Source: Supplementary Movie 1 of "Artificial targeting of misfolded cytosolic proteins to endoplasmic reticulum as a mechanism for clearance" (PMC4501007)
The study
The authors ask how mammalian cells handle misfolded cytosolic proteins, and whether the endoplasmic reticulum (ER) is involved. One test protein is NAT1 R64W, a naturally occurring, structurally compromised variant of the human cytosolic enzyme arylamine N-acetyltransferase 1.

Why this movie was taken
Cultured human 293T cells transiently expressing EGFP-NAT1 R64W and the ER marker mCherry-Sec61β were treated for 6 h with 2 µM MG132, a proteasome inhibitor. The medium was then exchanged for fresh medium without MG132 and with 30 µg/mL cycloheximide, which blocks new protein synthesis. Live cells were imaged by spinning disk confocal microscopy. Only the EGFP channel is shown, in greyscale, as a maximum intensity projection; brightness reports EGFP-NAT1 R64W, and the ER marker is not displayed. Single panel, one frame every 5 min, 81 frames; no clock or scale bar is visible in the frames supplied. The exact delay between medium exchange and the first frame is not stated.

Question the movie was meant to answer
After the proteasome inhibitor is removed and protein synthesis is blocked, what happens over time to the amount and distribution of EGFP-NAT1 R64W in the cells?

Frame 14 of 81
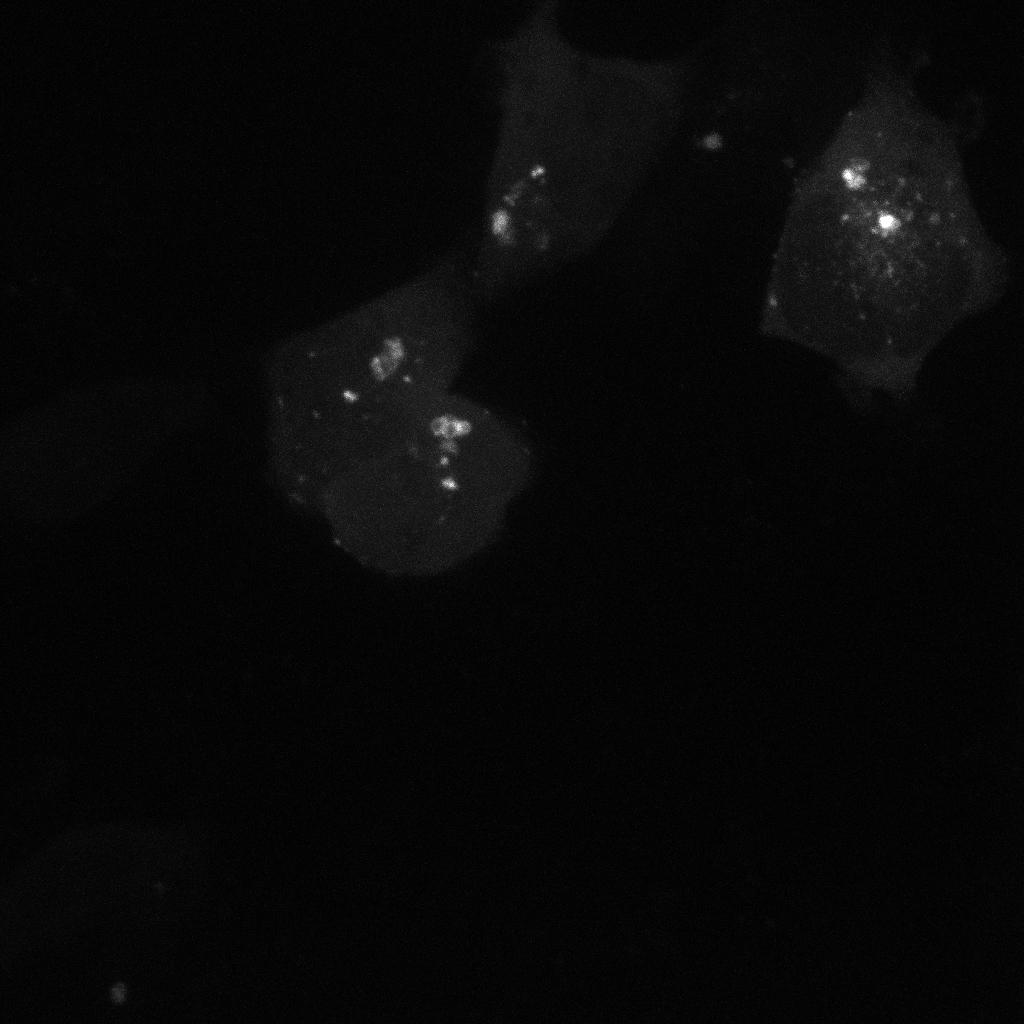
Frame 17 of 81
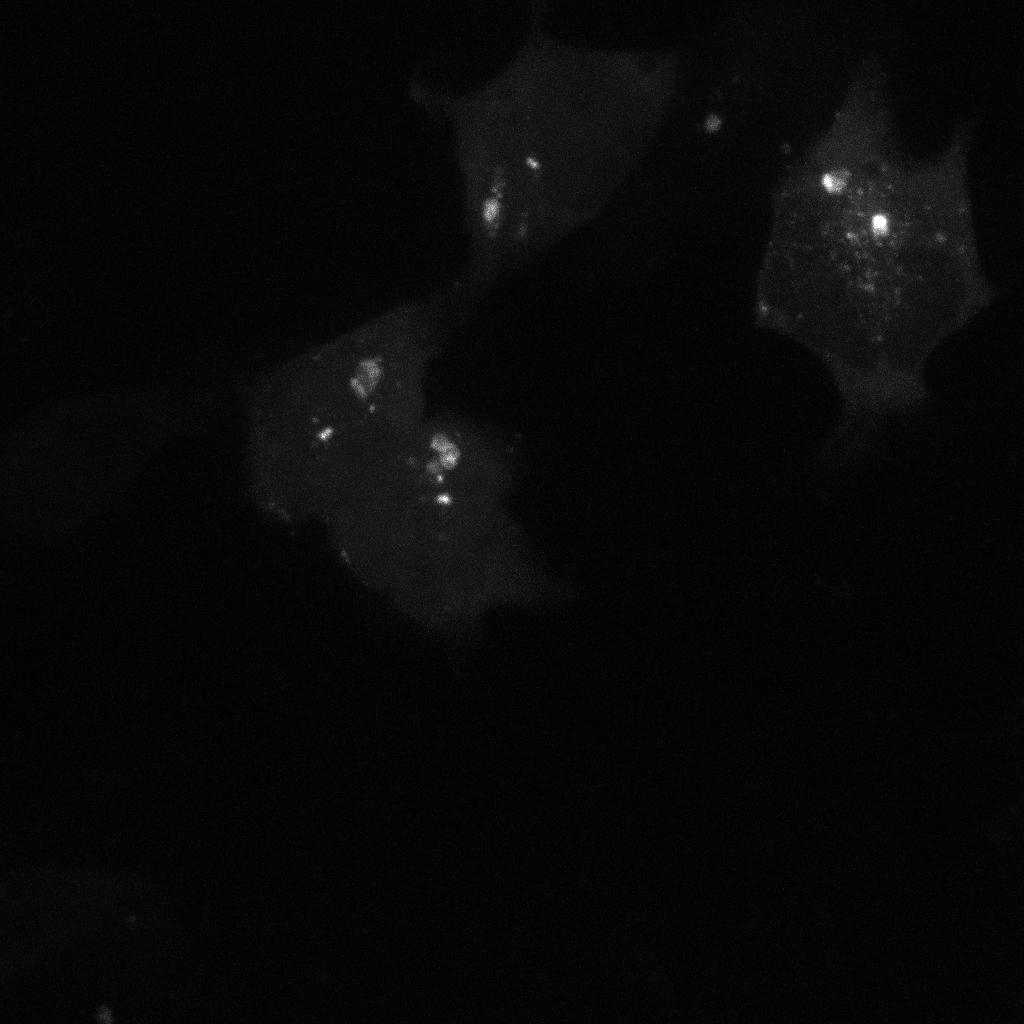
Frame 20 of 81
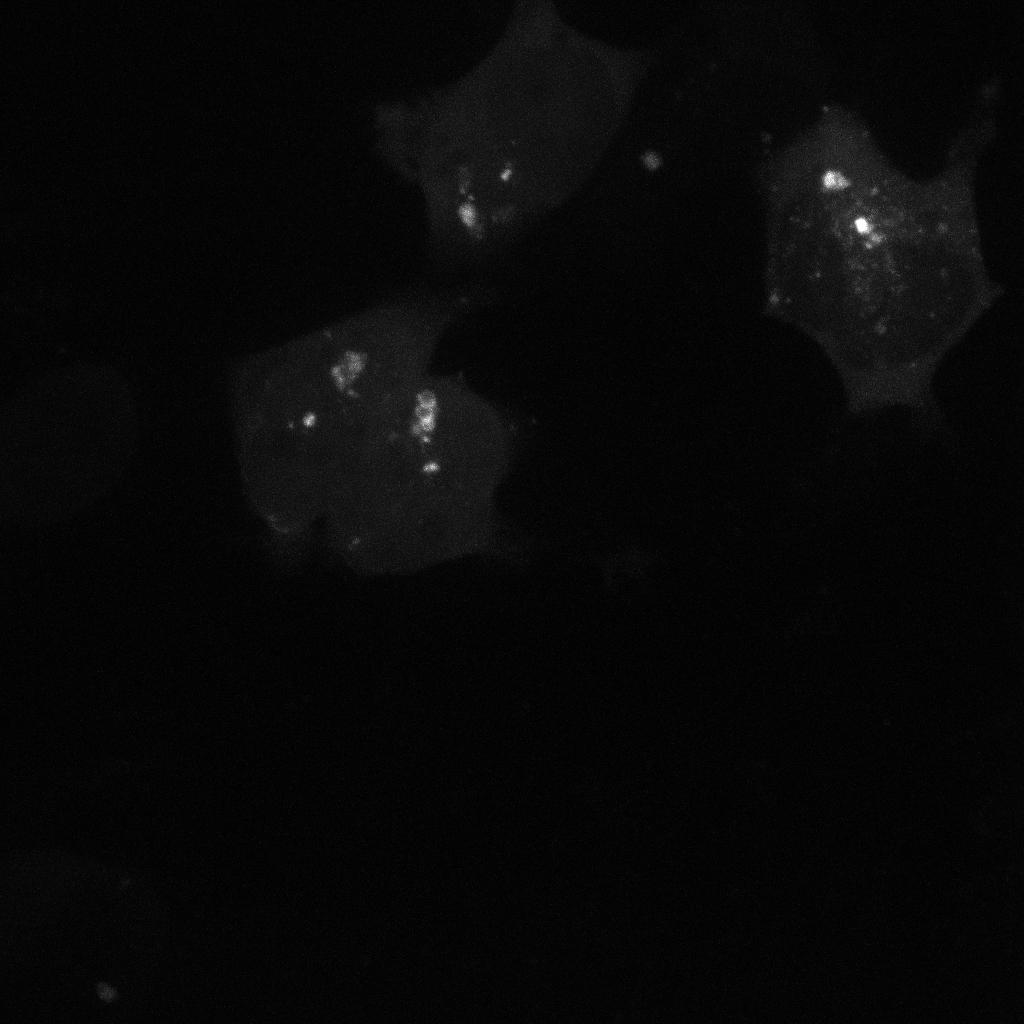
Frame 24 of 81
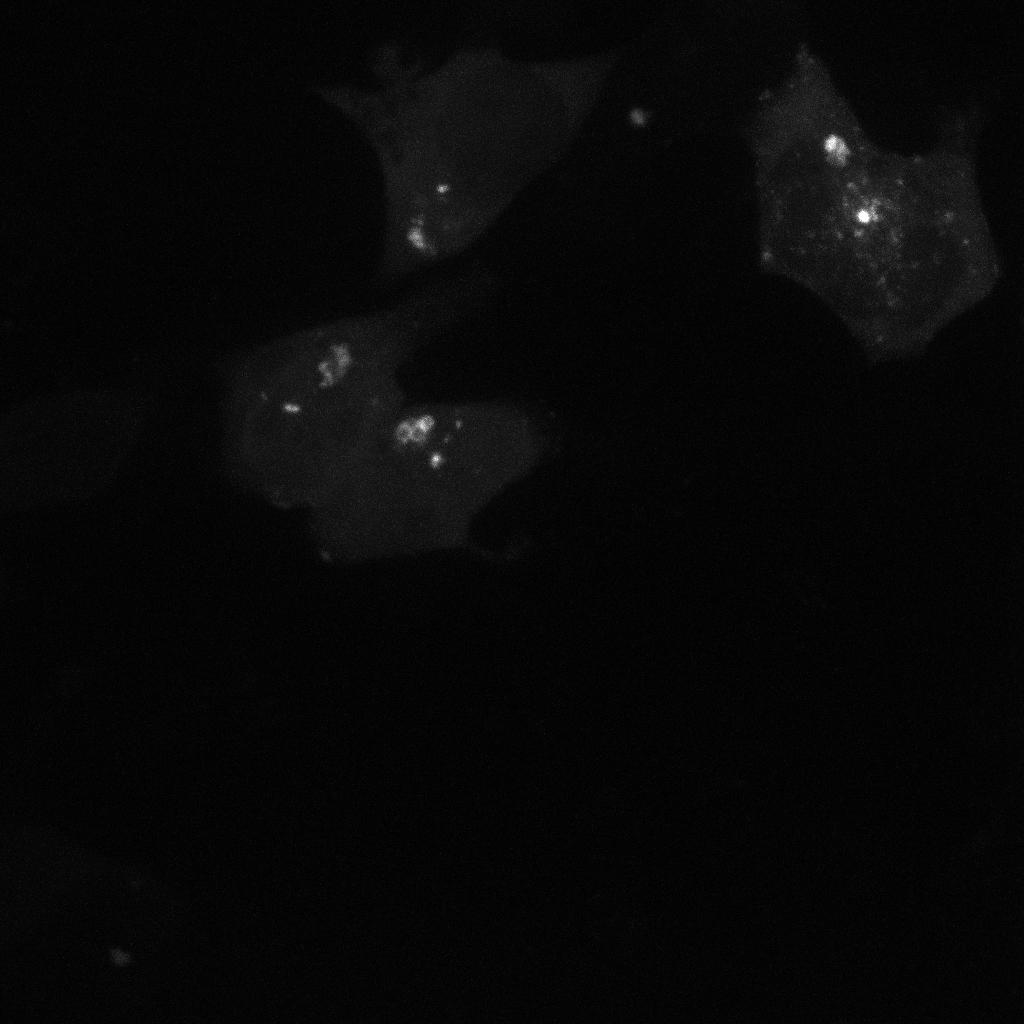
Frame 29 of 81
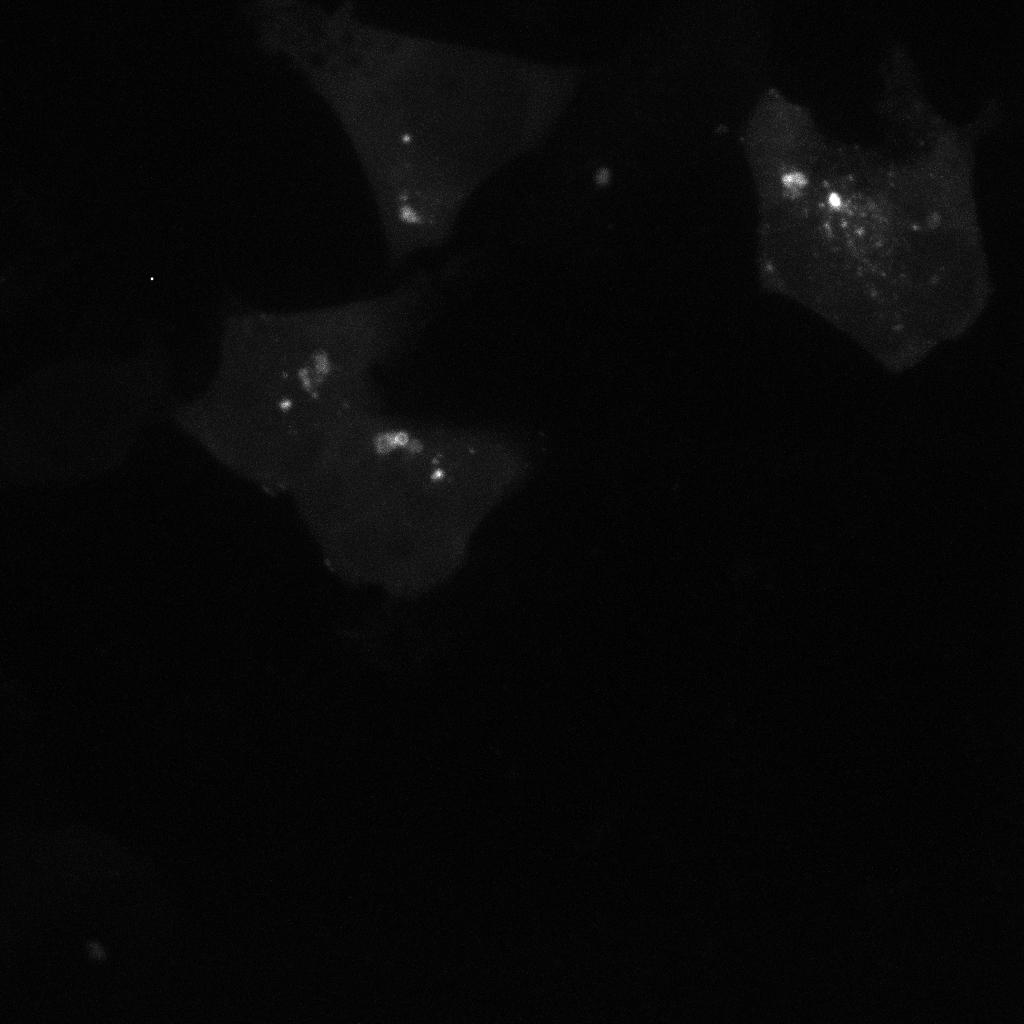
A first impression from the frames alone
Each cell has one dominant, elongated or double compact focus that turns and roams independently: possibly a centrosome-associated deposit. Seen: each bright cell has a dominant compact focus distinct from its lobed deposit. The upper adjoining cell's focus resolves into two bodies in several frames, the lower cell's briefly does so, and the right-hand cell's looks rod-like or two-lobed with changing orientation (frames 46-69). Foci swing past lobed clusters, approach and leave without fusing. Established: misfolded proteins can gather at the centrosome, which contains a pair of centrioles. Inference: a deposit on or around a centriole pair would explain the number, the paired form, the rotation and the mobility. The notes say these foci show little ER enrichment in the companion movie, so the lobed deposits and foci may be different compartments, not two sizes of one aggregate. Against it: the lower cell starts with additional smaller foci, and the right-hand focus sometimes sits at the edge of its puncta field.

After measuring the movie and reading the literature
Misfolded protein forms one twin dot per cell
In four of four bright cells, the misfolded enzyme being cleared forms one dominant twin or rod-like dot about half a micrometre long that slowly turns and, unlike the larger clumps, is not enriched in ER; this would fit a deposit on the cell's centriole pair, but no centriole marker was imaged.

Whether this focus is a centrosome deposit cannot be tested here: no centriole or microtubule marker was imaged and no nocodazole movie exists. What can be tested is whether the focus is paired, turns, and differs from the other deposits.

It is paired. In four of four bright 293T cells, two bodies fitted better than one elongated blob in 106 of 127 tracked frames, against 12 of 122 brightness-matched other spots; simulated pairs passed 60 of 60, uniform rods 7 of 120 and single spots 0 of 60. Earlier, noisier control sets gave 21% and 35%. A real dip lay between the bodies in 79 of the 106 frames, but in only 11 of 22 in the right cell, which was also unresolved before about frame 40; a rod is not excluded there. Spacing was 5.0-6.4 pixels, about 0.5-0.7 um by hand scaling, and shrank somewhat in most cells. Orientation turned but was more persistent than chance, and spacing did not rise with movement. Independent roaming was not tested against cell motion.

The focus and the larger deposits differ. In three cells Sec61b at the focus equalled its surroundings (0.99-1.02), while large deposits in all four cells were 1.5-2.1 times enriched. Hand-pointed deposit values had been mixed. This comes from the companion movie, which is the same field and not a replicate.

Replication is weak. In the cycloheximide-free movie, one fitted cell showed a twin in 22 of 43 frames; of five further bodies viewed, one looked twin-like and the others varied in size and shape.

A deposit around the centriole pair remains the best explanation, about 50%. It would explain a single turning twin of similar size in four cells. Against it are a second focus in the lower cell, unequal bodies, puncta that end up off-centre, and the variable bodies in the other movie. An ordinary two-part aggregate is nearly as good, about 37%.

The source paper says that some puncta without Sec61b are cleared, and Figs 4a and 4b show such bodies, but it does not describe twins or the centrosome. It saw no Vimentin with deposits in COS7 cells. The nearest opened paper, PMC9033585, shows that proteasome-inhibitor aggresomes start around centrioles. What may be new is narrow: an ER-poor twin focus of NAT1 R64W, followed live and still visible at frame 80 in three of four cells. Co-imaging centrin would decide it.

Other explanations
(1) Ordinary compact two-part or rod-like aggregate, not on centrioles: 0.37. For: variable shapes and sizes in Movie 3, unequal bodies, second focus, weak dip in the right cell. Against: similar spacing and one dominant twin in 4 of 4 Movie 1 cells.
(2) Autophagosome or other vesicle pair: 0.09. For: source reports partial LC3B overlap in 27-28% of COS7 cells. Against: no Rab7 overlap there; no LC3B test in these cells.
(3) Z-stack motion or optics: 0.04. Against: 10% in brightness-matched spots, no rise of separation with step, angle persists. Motion within a stack is not directly measurable.

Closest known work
Nearest opened: PMC9033585 (passages). Same: MG132, misfolded or ubiquitinated protein gathered at centrioles, restricted to them when aggresome growth is blocked. Differs: the passages read describe fixed, stained cells; no NAT1, no washout time-lapse, no paired spacing. Left as new: a twin, ER-poor NAT1 R64W focus followed live through clearance, if it is centriolar.
PMC4501007 (opened; source): same cells, non-ER puncta cleared; no twin structure or centrosome.
Abstract only, not opened: PMC1090566 (live EB1-mutant aggregates at centrosome), PMC4504077 (Tks4 R43W at centrosome), PMC12059050 (aggresome clearance by autophagy), PMC1750924 (asymmetric inheritance of aggresomes).

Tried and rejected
Automatic linking jumped to other deposits; anchored tracks used, failed frames dropped. One fitting run gave no output. Two weaker control sets (35%; 21%) were followed by a brightness-matched one (10%); all are reported. Hand-pointed lobe Sec61b ratios (0.71-1.31) did not show enrichment; several points lay off the deposits (green ratio as low as 0.95), and segmentation replaced them. Motion artefact disfavoured. Literature searches for NAT1 at the centrosome or live twin-dot deposits gave no match.

